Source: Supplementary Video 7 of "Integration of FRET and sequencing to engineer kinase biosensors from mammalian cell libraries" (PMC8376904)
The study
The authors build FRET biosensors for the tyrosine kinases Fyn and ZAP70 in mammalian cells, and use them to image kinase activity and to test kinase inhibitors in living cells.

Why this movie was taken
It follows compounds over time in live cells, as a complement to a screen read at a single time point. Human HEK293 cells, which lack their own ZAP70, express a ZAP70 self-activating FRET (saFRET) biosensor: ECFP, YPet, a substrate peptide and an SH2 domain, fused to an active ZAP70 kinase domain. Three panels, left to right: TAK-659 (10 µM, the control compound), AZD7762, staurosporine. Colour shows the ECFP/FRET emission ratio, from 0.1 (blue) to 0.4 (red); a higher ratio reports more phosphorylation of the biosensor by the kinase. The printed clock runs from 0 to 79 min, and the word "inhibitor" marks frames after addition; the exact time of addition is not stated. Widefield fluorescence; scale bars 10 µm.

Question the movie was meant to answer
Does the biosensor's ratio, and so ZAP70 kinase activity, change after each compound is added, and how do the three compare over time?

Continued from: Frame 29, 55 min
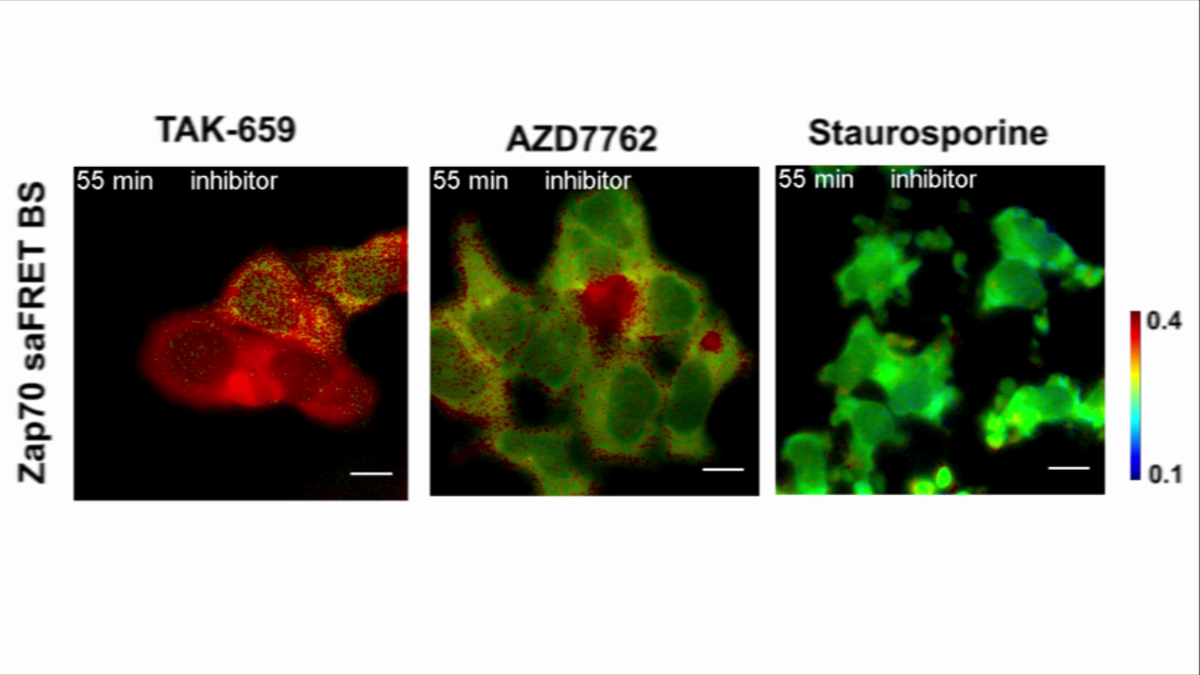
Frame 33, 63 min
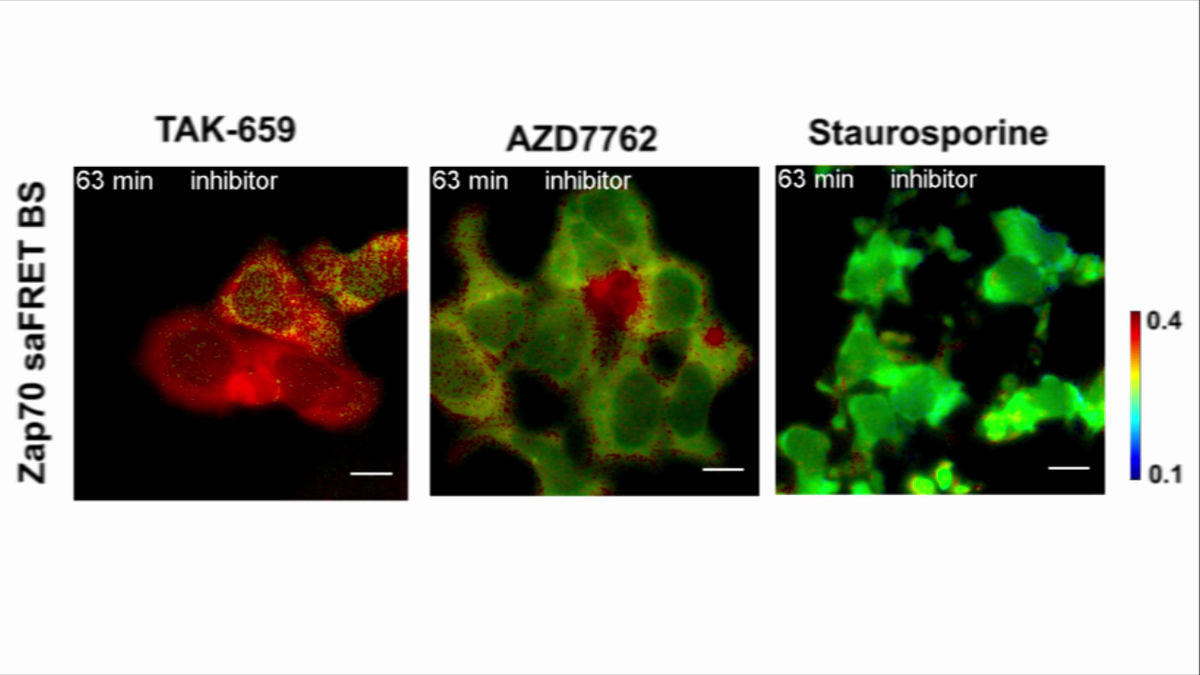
Staurosporine holds the biosensor at its low steady state, so phosphatases have stripped most of what they can and the blocked kinase shows no clear recovery. The cell bodies keep nearly the same ratio while their edges still change. The star-shaped cell rearranges its arms, its neighbour's broad spiky side shrinks to a faint strand, and the tail that rejoined the upper paired cell narrows again almost to a separate island. The rounded bodies at the lower margin become larger and more numerous, as in blebbing. The effect on shape therefore continues after the ratio has settled, and these shape changes do not drive the reading.

The AZD7762 cells have stopped falling: their mean stays at about 0.28, with high-ratio speckles increasingly confined to thin edges. This fits partial inhibition that has reached its own balance point. The gap near the very high central cell widens as its neighbours pull apart, probably through local retraction.

The TAK-659 cells still show no fall; the upper cell separates slightly from its neighbour and grows a pointed tip again, so its protrusive machinery is still working.

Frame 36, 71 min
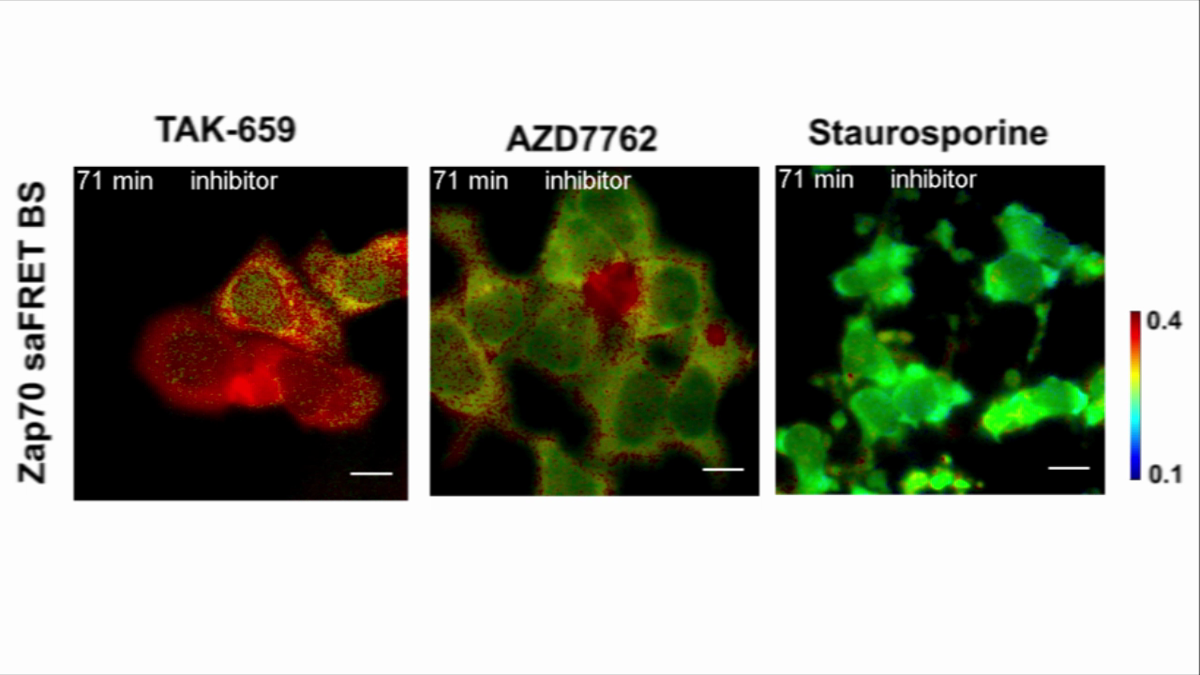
Both strongly responding groups sit near their own balance points, with staurosporine's well below AZD7762's. In the staurosporine cells the biosensor ratio stays at about 0.25 and nearly uniform, so the fused kinase remains blocked without visible recovery. AZD7762 cells show no further drop, and at about 0.29 read slightly higher than at 63 minutes, as expected if residual kinase activity now matches the phosphatases.

Staurosporine still reshapes the cells. The star-shaped cell exchanges its points for rounded lobes, and bodies in the central group become rounder. A strand below the upper pair grows longer and beaded. Weakened cortical actin probably lets membrane tension round the bodies and bead thin processes. At the lower margin the rounded bodies multiply and shed small satellites, which looks more like real blebbing, perhaps of a dying cell.

In the AZD7762 cluster, the gap near the very high cell shrinks, so that retraction was temporary.

The TAK-659 cells stay high but dip for the first time: the upper cells go from about 0.34 to 0.33, slightly below their start, and lower values break through in the bright lower cells. The AZD7762 group does not dip at the same time, so this may be weak, late inhibition, but one small step could also be an imaging change in that dish.

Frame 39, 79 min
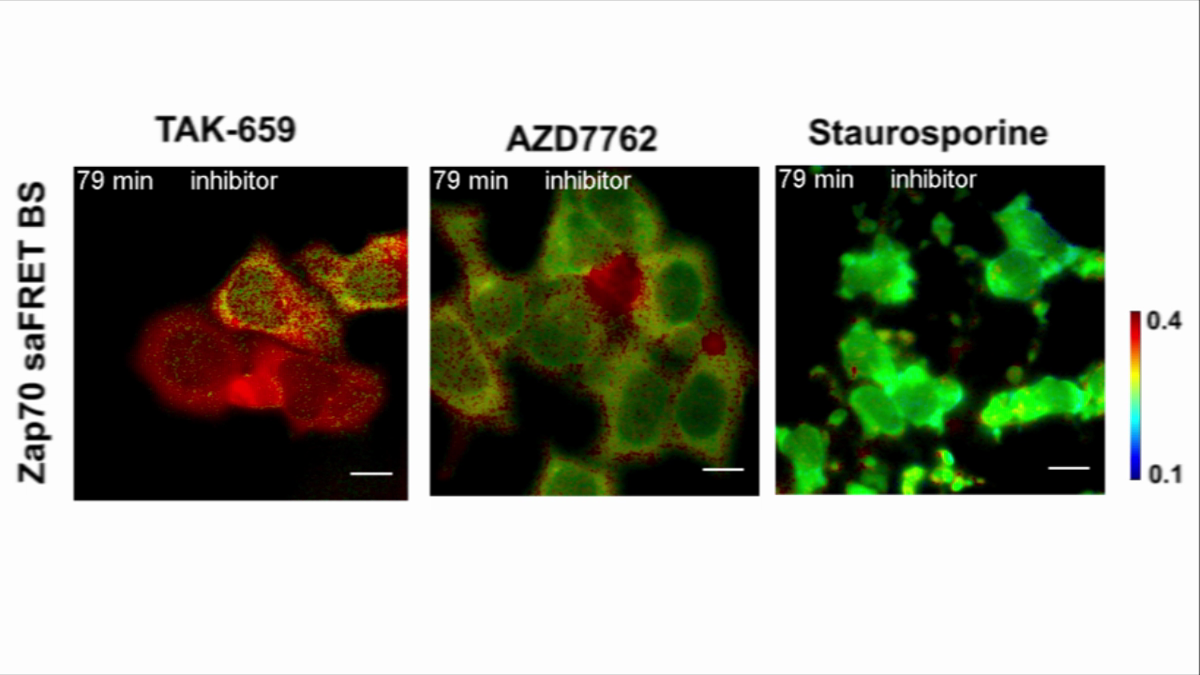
The three compounds end with the biosensor at three levels: about 0.25 with staurosporine, 0.29 with AZD7762, and still high with TAK-659. Staurosporine and AZD7762 cells keep about the same ratio as at 71 minutes, so the plateaus hold, with no visible recovery of the fused kinase. The small dip in the TAK-659 cells also holds, at about 0.32 in the upper pair, so inhibition there is weak at most; the brightest cells remain mostly beyond the readable scale. Poor entry is an unlikely reason, because another movie of this study shows TAK-659 lowering the ratio of an active ZAP70 biosensor within minutes but not that of a kinase-dead one. Biochemically it prefers SYK to ZAP-70 (IC50 3.2 versus 87 nM; PMC5352193), but that alone does not explain so weak an effect at 10 µM. Whether AZD7762 acts directly on ZAP70 cannot be read from the ratio.

Staurosporine cells still change shape. The star-shaped cell draws in its long side lobe and becomes compact, with small knobs around it. The beaded strand below the upper pair thins into separate-looking beads, probably as tension squeezes a process with weakened actin support. Most cell bodies stay whole, but the cluster at the lower margin is now a set of rounded lobes with small fragments, suggestive of blebbing or apoptotic breakup of one cell.

In the AZD7762 cluster, neighbours largely close a small gap, while the lowest cell pulls away from the others.

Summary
Each HEK293 cell carries a ZAP70 kinase domain fused to its own reporter. The kinase phosphorylates the substrate, the SH2 domain binds it, and the ECFP/FRET ratio rises. Cellular phosphatases presumably oppose this, so the ratio reports a balance.

From 0 to 15 min, before the label "inhibitor", the biosensor stayed phosphorylated and its ratio crept up in all three groups (staurosporine 0.30 to 0.32, AZD7762 0.32 to 0.34), probably a shared imaging drift. Staurosporine-group cells became ragged at 15 min without a fall in ratio. By 23 min, with all groups labelled, their mean had dropped to 0.28; it fell in shrinking steps to a plateau of about 0.25 by 47–55 min, while the cells retracted into spiky, later blunter bodies and one group of rounded bodies at the lower margin blebbed or broke up. AZD7762 cells declined more slowly, were back at their starting level at 31 min and below it from 39 min, and levelled off at 0.28–0.29 from about 55 min; they spread and flattened instead of retracting. TAK-659 cells stayed near baseline to 63 min and dipped slightly at 71–79 min. The curves fit a blocked or weakened kinase whose phosphate is removed by phosphatases, with no clear recovery.

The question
The movie largely answers it. Biosensor phosphorylation falls early and furthest with staurosporine (15 versus 23 and 47 min), falls slowly and partially with AZD7762 (23, 39 and 55 min), and hardly falls with TAK-659 (upper cells about 0.34 at 0 min and 0.32 at 79 min). The ranking is clear, and the TAK-659 cells argue against a shared imaging drift causing the falls. The link to ZAP70 is good for staurosporine, which is known to bind the ATP pocket of this kinase domain (PMC4608720), and weaker for AZD7762, whose effect could be direct or indirect. In another movie of this study a kinase-dead ZAP70 biosensor reads a steady 0.22 or so; if the two can be compared, staurosporine brings the sensor close to its floor. In that movie and another, TAK-659 does lower ZAP70 biosensor ratios, so its weak effect here is not explained by failure to enter cells. Exact delays cannot be measured without the addition time, each group has only a few cells, and the colours cannot separate values above about 0.36, so the brightest TAK-659 pair says little.

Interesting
First, staurosporine-group cells remodel at 15 min, before their ratio falls. In HeLa cells staurosporine triggers shrinkage within 2–5 min (PMC3430301), so shape could respond sooner than the biosensor loses phosphate, or the edges may have been disturbed mechanically. The order is visible; the cause is uncertain. Vehicle controls, a recorded addition time and an actin marker would test it.

Second, the two compounds that lower the ratio push shape in opposite directions: staurosporine cells retract, AZD7762 cells spread from about 31 min as their footprint grows and their signal thins. Shape change therefore does not by itself produce the fall. Spreading may come from AZD7762's other kinase targets or from ordinary settling; a vehicle control would tell. Nuclei also read lower than cytoplasm in AZD7762 cells, but by about as much at 0 min as at 55 min, and an upper TAK-659 cell shows it too, so this is a property of the biosensor or of cell thickness rather than a drug effect.

Third, the very high central AZD7762 cell and a small round body nearby stay high while neighbours fall, and the central cell shrinks. They may be dying or autofluorescent, or contain clipped or drug-insensitive biosensor. Their persistence is clear; their identity is not. A viability dye, separate channels and a wider ratio scale would distinguish these.

